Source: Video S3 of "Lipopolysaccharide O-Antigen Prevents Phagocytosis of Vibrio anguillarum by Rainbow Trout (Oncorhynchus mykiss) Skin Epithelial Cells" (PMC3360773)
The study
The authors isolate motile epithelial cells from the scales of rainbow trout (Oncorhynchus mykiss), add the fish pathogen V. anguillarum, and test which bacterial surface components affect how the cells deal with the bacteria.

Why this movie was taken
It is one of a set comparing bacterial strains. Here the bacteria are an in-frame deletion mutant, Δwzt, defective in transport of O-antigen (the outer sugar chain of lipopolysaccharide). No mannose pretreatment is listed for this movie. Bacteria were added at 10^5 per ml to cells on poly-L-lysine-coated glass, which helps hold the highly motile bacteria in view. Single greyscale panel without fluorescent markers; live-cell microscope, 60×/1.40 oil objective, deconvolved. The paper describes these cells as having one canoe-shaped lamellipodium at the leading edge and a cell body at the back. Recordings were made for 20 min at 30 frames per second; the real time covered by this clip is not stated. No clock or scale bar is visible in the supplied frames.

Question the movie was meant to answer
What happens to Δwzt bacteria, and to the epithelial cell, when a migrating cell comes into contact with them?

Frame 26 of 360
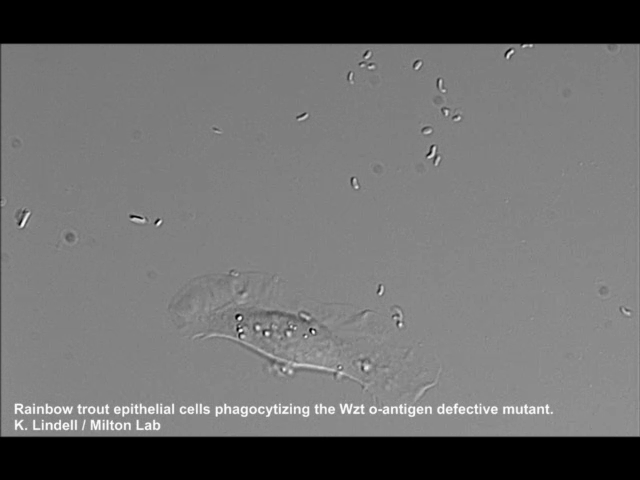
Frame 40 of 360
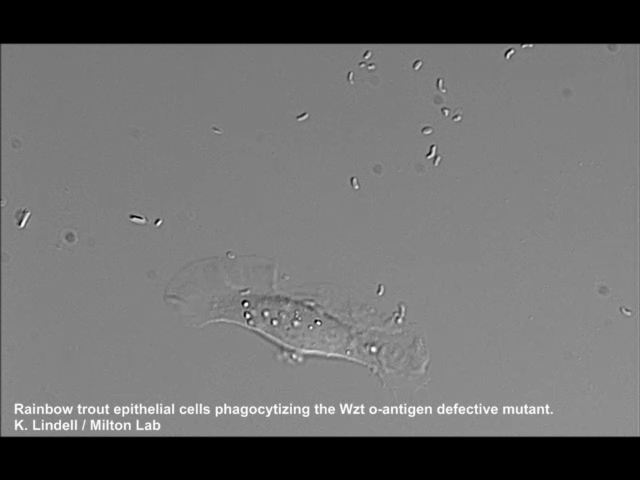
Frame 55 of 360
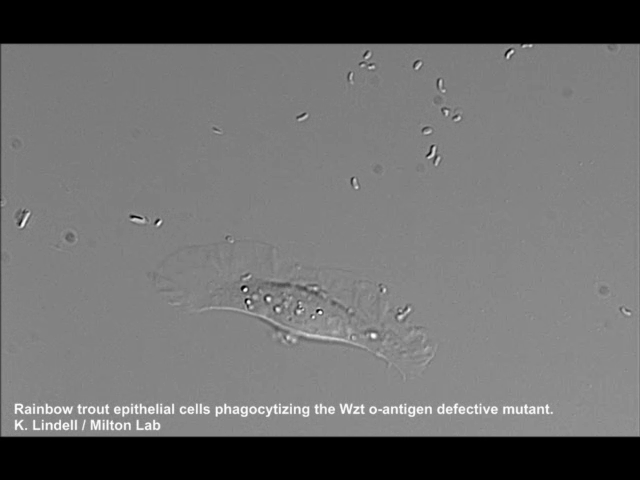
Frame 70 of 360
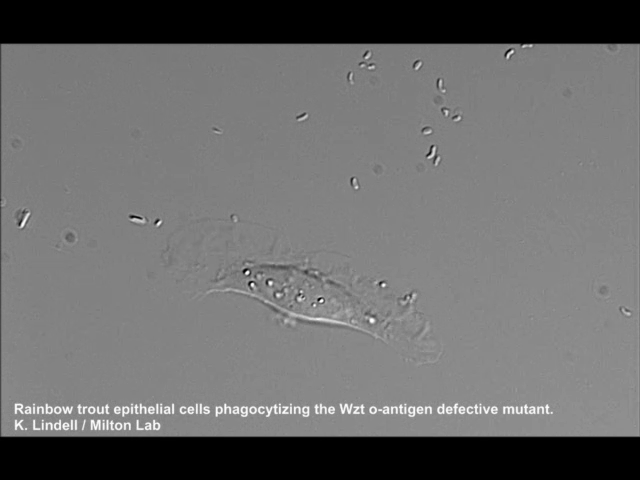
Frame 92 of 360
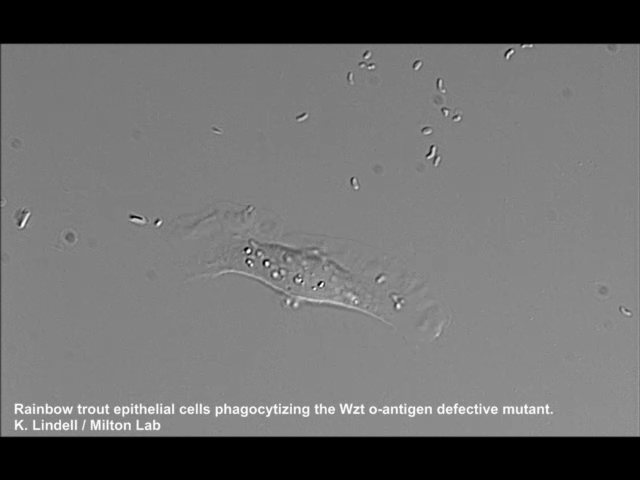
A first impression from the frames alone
Captured bacteria are drawn rearward over the glass, then reverse and travel forward on reaching the cell body. Seen: at least six bacteria first move back against the crawling direction, then forward once the body front reaches them, while untouched bacteria stay fixed. Passive overrunning cannot give backward motion over the glass. Established: retrograde actin flow can carry surface-bound particles. Inference: the reversal marks a mechanical handover from rearward-flowing lamellipodial actin to material moving with the body. The bacteria may act as natural probes of that boundary, and docking there may be the step before uptake.

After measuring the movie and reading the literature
Captured bacteria slip backward, then ride forward
In one movie of a crawling fish skin cell, six bacteria it touched slid back over the glass by less than one bacterial length before being carried forward with the cell, and five of the six had first been nudged forward.

Two things limit this finding from the start. The rearward motion of the bacteria did not match the movement of nearby cell texture, and no actin marker, bead or inhibitor data exist here to test the cause. All the measured cases also come from one cell.

What is seen is nonetheless real. When this trout keratocyte touches Δwzt bacteria, six rods slide 5-9 px backward over the glass and then travel forward with the cell. Rods are about 12 px long, so the slip is less than one bacterial length. Untouched rods hold still to about 0.1 px, which rules out drift. Fourteen of 17 static spots changed during the movie; the six are among these, and not every other spot was tested for a rearward leg.

The first reader's order of events needs correction. Five of the six were first nudged forward, two of them by about 20 px, and only three ended the rearward leg behind their starting point. Three further tracks, including the curved rod's, were dropped because the overlay showed them off, or not clearly on, a rod. Turning points lay within about 16 px of an approximate body-front line, with two rods visibly touching it; the left rod turned a rod length ahead and slipped again later. The turn is near the body front, not sharply at it. One particle simply rode the leading edge.

Mechanism is inference. Texture on the left wing, and weakly on the right flank, moves rearward while the body advances, which allows retrograde flow or rearward ruffling. But the pooled lamellipodial texture moved slightly forward, and texture beside the five tracked rods ran between -0.29 and +0.05 px/frame against 0.41-1.30 for the rods. Pivoting could explain the second rod and perhaps the near-flank rod.

In the ΔwbhA movie one rod repeated the sequence, by eye. The few wild-type rods followed showed no rearward leg. An automated census could not establish a strain difference: it lost most mutant rods in that ΔwbhA movie too.

The paper reports transport along the lamellipodium to the cell body and uptake; Figures 1, 4 and 5 show positions and endpoints, not this motion. The nearest opened paper, PMC5299216, shows beads carried rearward on lamellipodia by actin polymerisation; PMC3086868 maps keratocyte flow. What remains new is a small description: forward nudge, backward slip, forward carriage of glass-held bacteria. Verdict: real but partly misdescribed, a new example of a known kind; the handover and docking ideas are untested.

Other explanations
1. Ruffles sweep or fold rods rearward mechanically (about 25%). For: the three flank rods lie among ruffles. Against: left and central rods slide with little visible ruffling.
2. Pivoting or tumbling on a tethered pole, shifting the centre by up to about 6 px. Sufficient for the second rod (5 px leg, spins at f19-24) and possibly the near-flank rod (5.4 px); about 15% as the whole explanation. Against: four legs of 7-9 px, and the central rod keeps its orientation.
3. Stage drift or tracking error (under 5%). Against: static rods; overlays on the rods. For: several tracks did fail and were dropped.
4. Bacterial swimming (about 5%). Against: untouched rods stay still and motion begins on contact.
5. A sharp mechanical handover at the body front (about 10%). For: second and central rods turn at visible contact. Against: others turn up to about 16 px away and the left rod slips twice.

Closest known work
Nearest opened: PMC5299216 (passages): poly-D-lysine beads bound to 3T3 lamellipodia move rearward, driven mainly by actin polymerisation. Same: surface-bound particles carried rearward. Differs: beads, fibroblasts, actin imaged. What is left as new is only the description of glass-held bacteria on a keratocyte being nudged forward, slipping back, then carried.
PMC3360773 (passages and Figures 1, 4, 5): same movie; reports transport along the lamellipodium to the body, not the glass-frame sequence.
PMC3086868 (passages): keratocyte retrograde flow in cell and lab frames, slower at higher adhesion; no bacteria or particles in passages read.
PMC3791455 (passages): macrophage lamellipodia lift surface-bound E. coli; no inward movement by filopodia.
PMC12462119 (passages): salmon keratocyte immune genes; no particle tracking seen.
PMC2518865 and PMC2535565: search listings only (virus transport on protrusions; fast and slow flow zones).

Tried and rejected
Second-rod auto-track jumped off at its spin, re-seeded. A check's output was cut off and its tracks were not saved; checks failed. Pair, o3 and o5 tracks dropped after overlay. First census gave no output.
Second census, spots followed for at least 25 frames and moved at least 8 px, out of changed spots: main 9 of 14, wild type S1 1 of 13, S5 mutant 1 of 13, complemented S6 3 of 23, mannose S7 2 of 68. The mutant S5 scores like wild type because the tracker loses most of its rods (8 of 13 lost), so the method fails its positive control and supports no strain difference. In S7 most 'changed' spots did not move, so change there is not contact.
Flow comparison of S1 and S5: pooled -0.09 and -0.69 px/frame, both forward rather than rearward, and S1 gave few windows. S5 did not show a rearward-flow zone like the main movie's apart from small patches. S5 auto-tracks were unreliable during tumbling. No pixel size or real time.

